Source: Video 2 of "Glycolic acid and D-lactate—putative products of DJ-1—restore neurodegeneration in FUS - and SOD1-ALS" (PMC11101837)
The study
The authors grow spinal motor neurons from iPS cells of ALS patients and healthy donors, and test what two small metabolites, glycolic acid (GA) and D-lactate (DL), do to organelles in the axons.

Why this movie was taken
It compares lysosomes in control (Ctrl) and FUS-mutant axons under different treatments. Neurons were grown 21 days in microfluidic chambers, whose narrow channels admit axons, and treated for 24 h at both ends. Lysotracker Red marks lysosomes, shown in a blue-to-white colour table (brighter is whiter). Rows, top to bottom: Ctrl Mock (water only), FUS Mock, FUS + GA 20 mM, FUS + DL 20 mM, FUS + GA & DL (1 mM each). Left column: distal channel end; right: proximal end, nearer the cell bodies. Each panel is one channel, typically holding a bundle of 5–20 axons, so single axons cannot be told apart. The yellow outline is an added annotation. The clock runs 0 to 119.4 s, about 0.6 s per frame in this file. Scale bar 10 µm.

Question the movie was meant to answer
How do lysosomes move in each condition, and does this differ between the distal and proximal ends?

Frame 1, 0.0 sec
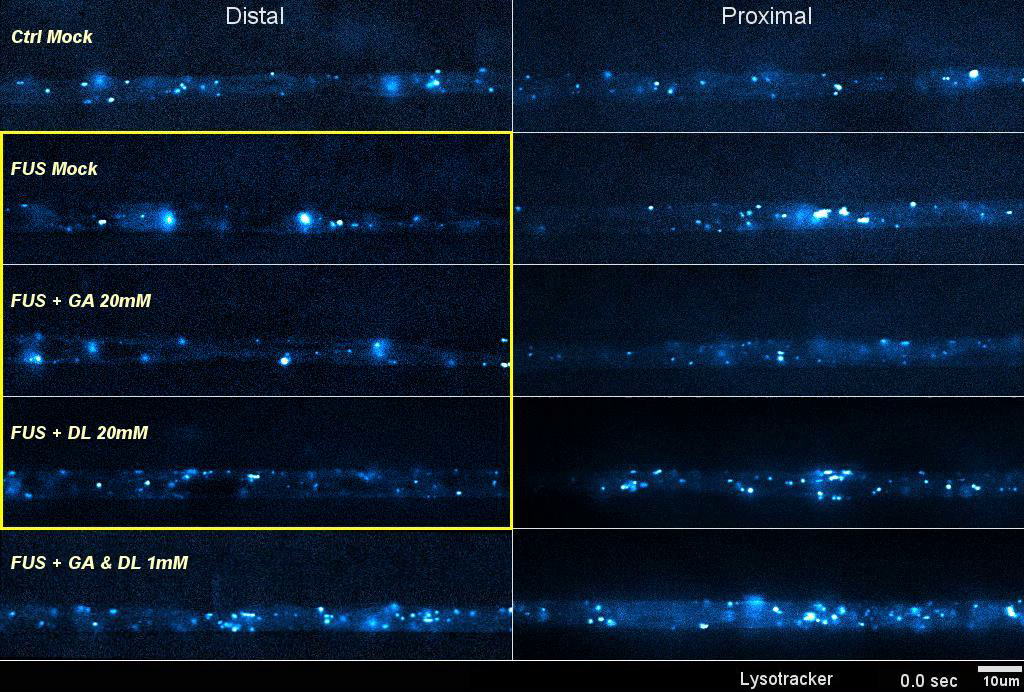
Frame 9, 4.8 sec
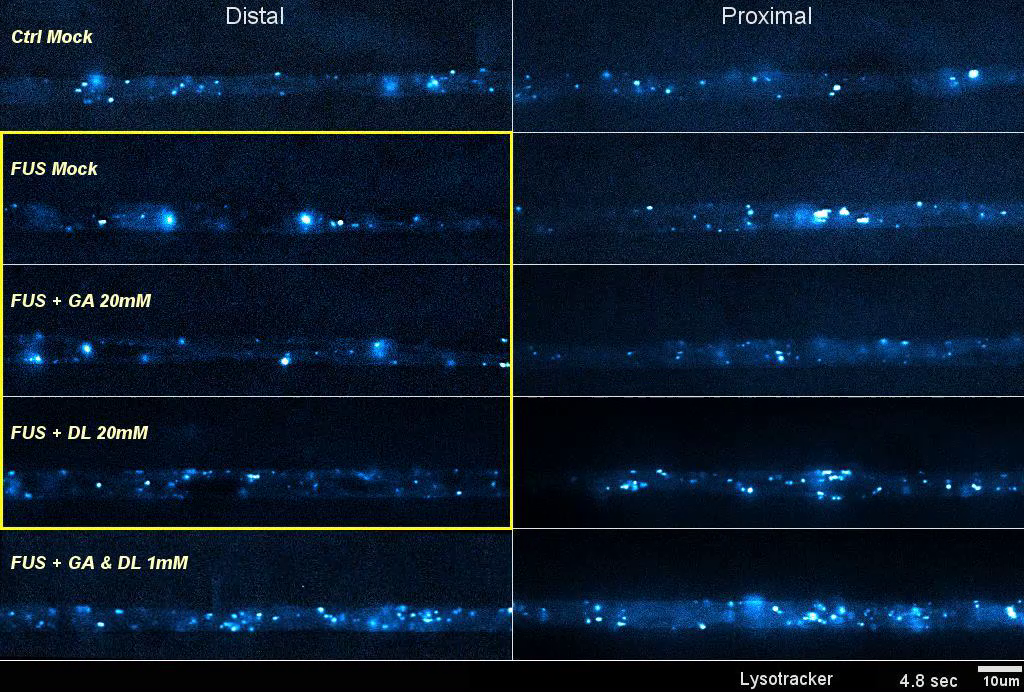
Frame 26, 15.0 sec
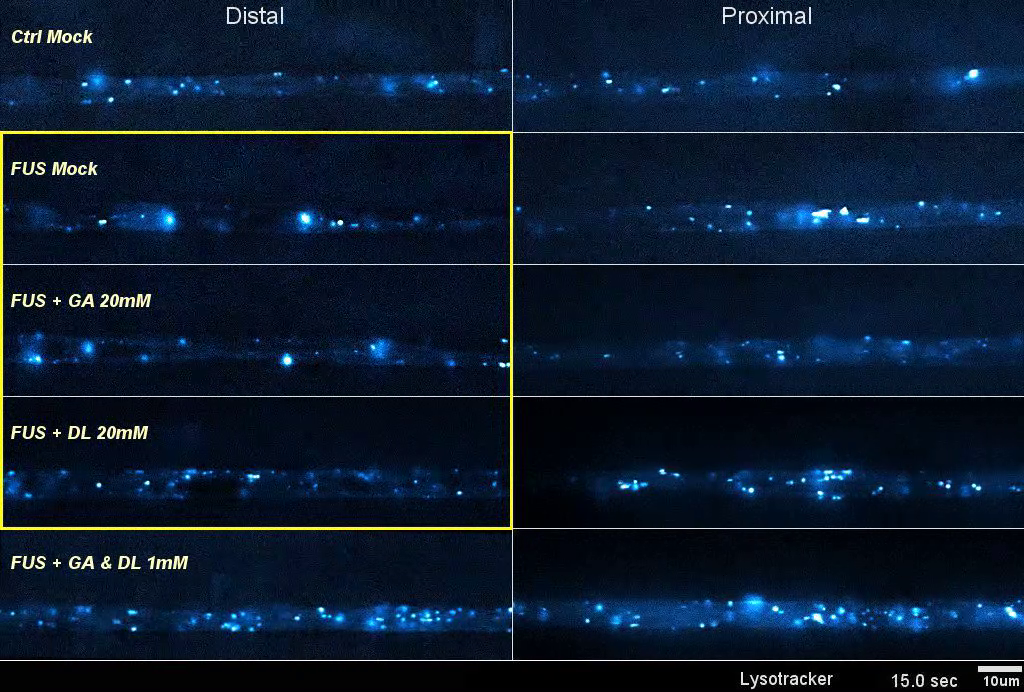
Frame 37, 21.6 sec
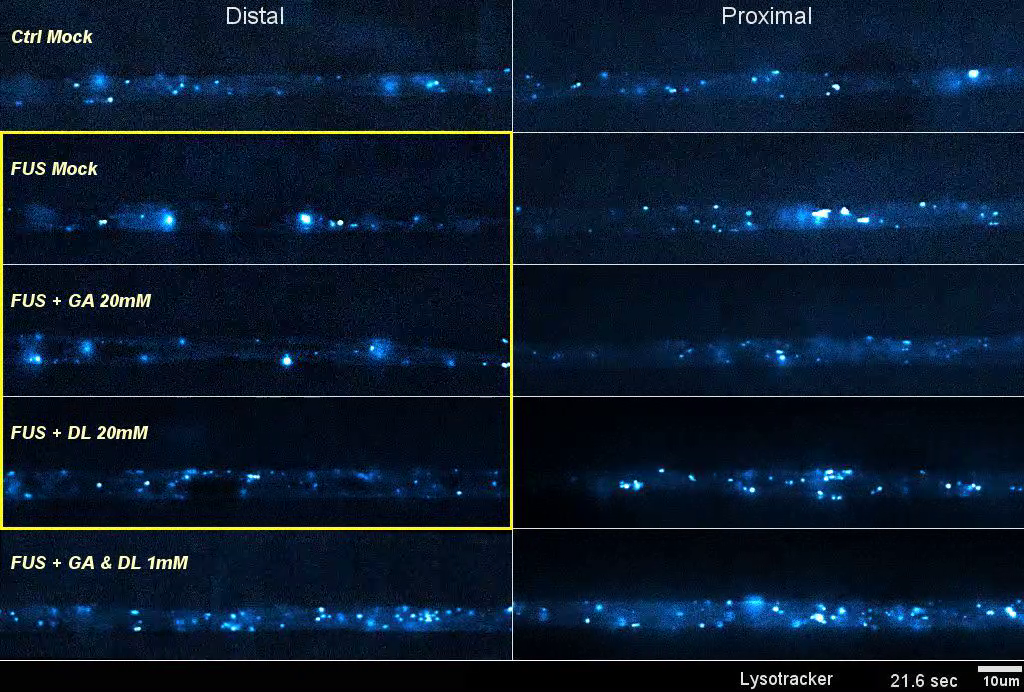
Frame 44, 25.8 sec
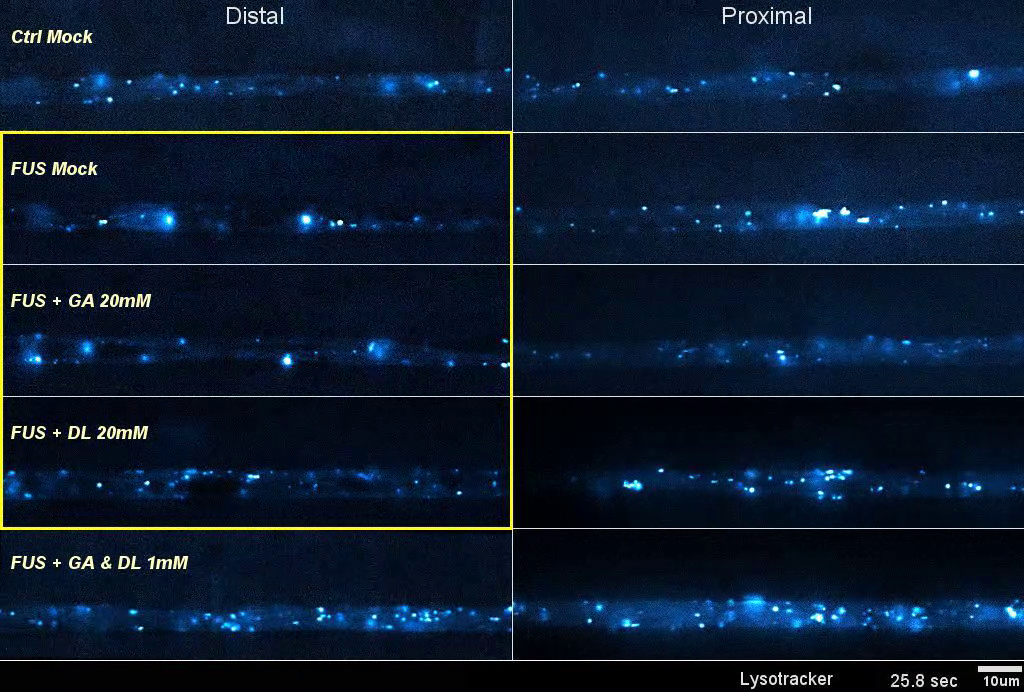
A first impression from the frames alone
Both metabolites at 1 mM go with distal movement where either alone at 20 mM does not. Frames: distal FUS Mock, GA and DL lysosomes keep nearly the same arrangement throughout, while distal combination lysosomes run repeatedly over 5-30 µm, as distal control ones do. Proximal bundles move in every condition. Inference: a twentyfold lower dose of each, given together, outperforms either alone. Simple additive dosing does not predict this. It suggests that GA and DL feed different steps, or that 20 mM is itself inhibitory (for example an acid or osmotic load). There is only one channel per condition.

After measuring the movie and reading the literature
Two metabolites together, not singly, revive lysosome traffic
In one channel per condition, distal lysosomes of FUS-mutant nerve fibres make no long runs with 20 mM of glycolic acid or D-lactate alone but do with 1 mM of each together, which is what the source paper already reports and quantifies as its main result.

Lysosomes in a healthy motor axon shuttle along microtubules; in FUS-mutant axons this traffic fails at the far end and persists near the cell body. The reader noticed that 1 mM glycolic acid plus 1 mM D-lactate goes with distal traffic, whereas 20 mM of either does not. There is one channel per condition, so the movie alone cannot establish a treatment effect, but what the reader saw is there.

With detection matched for contrast, distal tracks of at least 10 µm number 8 of 80 in control and 16 of 77 with the pair, and 0 of 62, 0 of 74 and 0 of 57 in FUS Mock, GA and DL. Shuffling frames leaves 1 and 3 in the two moving panels, so those runs are not linking errors; the shorter 5 µm cut fails this test and I do not use it. Proximal panels all contain long runs, fewest in GA (5 of 102) and DL (3 of 83). GA distal is intermediate rather than frozen: its moving fraction is 0.24, against 0.06 to 0.09 in DL and Mock and about 0.5 in control and pair, through slow drift of blobs seen in kymographs.

The mitochondrial movie of the same treatments agrees by JC-1 colour: distal green in Mock, GA and DL, red in control and pair. Its motility is weaker evidence. Mock and DL are still (moving fraction 0.03 each), but GA (0.11) is not separable from the pair (0.13), and no distal panel gave a track of 10 µm.

None of this is new. It is in the abstract; Figure 1A projects these very channels and states the 20 mM comparison; Figure S3 plots it, with an EC50 of 485 µM for the pair and both single-compound medians below Mock. One detail runs the other way: single compounds have longer upper tails, to about 25 and 29 µm against 16 µm in Mock, so a few tracks may respond.

Non-additivity therefore stands in this assay. That 20 mM inhibits is largely answered: either compound at 1 mM also fails (Figure S2), and 10 mM of both, the same total load, works. Intermediate single doses and an osmolality control are missing. That the compounds feed different steps is untested and is already the authors' hypothesis; in Toyoda 2014 either alone restored mitochondrial potential.

The finding is real and is the paper's headline.

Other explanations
(a) 20 mM is itself inhibitory (acid or osmotic load), hiding a benefit of a single compound: about 5%. AGAINST: 1 mM of either alone also fails (Fig S2); the pair at 10 mM each, the same 20 mM total, still works and leaves control axons normal (Fig S3A); proximal axons in 20 mM still run; no toxicity seen by the authors; NaOH was added to dissolve GA. FOR: single-compound medians sit slightly below Mock; proximal GA20 and DL20 have the fewest long runs, 5 of 102 and 3 of 83; no osmolality control in the treatment Methods; single doses between 1 and 20 mM are not plotted. 
(b) Channel choice or poor channel health: cannot be excluded from the movie (1 channel each), about 5% as the main cause given the paper's pooled data; beaded distal Mock and GA channels fit it. 
(c) Display gain or dimness: rejected by contrast matching and dimming. 
(d) Drift, repeated frames, linking errors: rejected for runs >=10 um; linking errors do contaminate the 5 um cut.

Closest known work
PMC11101837 (source, opened): the identical finding, quantified; nothing of the observation is left as new. PMC4133730 (Toyoda 2014, passages opened): 1 mM GA or DL alone restores mitochondrial potential in DJ-1-depleted HeLa cells, 10 mM of either supports dopaminergic neurons, L-lactate does not; differs in that one compound suffices and no axonal transport appears in the passages read. PMC8811841 (Chovsepian, passages opened): GA alone tested at 2.5-20 mM on cortical neurons after ischaemia; 5-20 mM lowers calcium beyond an NaCl osmolality control; other model. PMC10252208 (abstract only): magnetic stimulation restores FUS-ALS axonal motility; same phenotype, other rescue.

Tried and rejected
Repeated frames, drift, saturation, gain do not explain the difference. First tracker run used a wrong scale bar; an intermediate run returned nothing. The 5 um cut was dropped because shuffled frames match it. My earlier statement that V1 behaves identically is withdrawn: tracking cannot see distal mitochondrial runs even in Ctrl (6 tracks >=5 um, shuffled 7), so its zero for GA counts for nothing. Tracking V12 at a fixed threshold was overwhelmed by background spots, up to 317 per frame, so only self-correlation is used there; its Ctrl distal is itself only modestly mobile (0.66 over 90 s, against FUS Mock 0.86 and riluzole 0.90). A rightward excess of runs in the pair's distal panel (39 to 1) was dropped: proximal FUS Mock is equally one-sided (30 to 3), and one channel cannot support it.

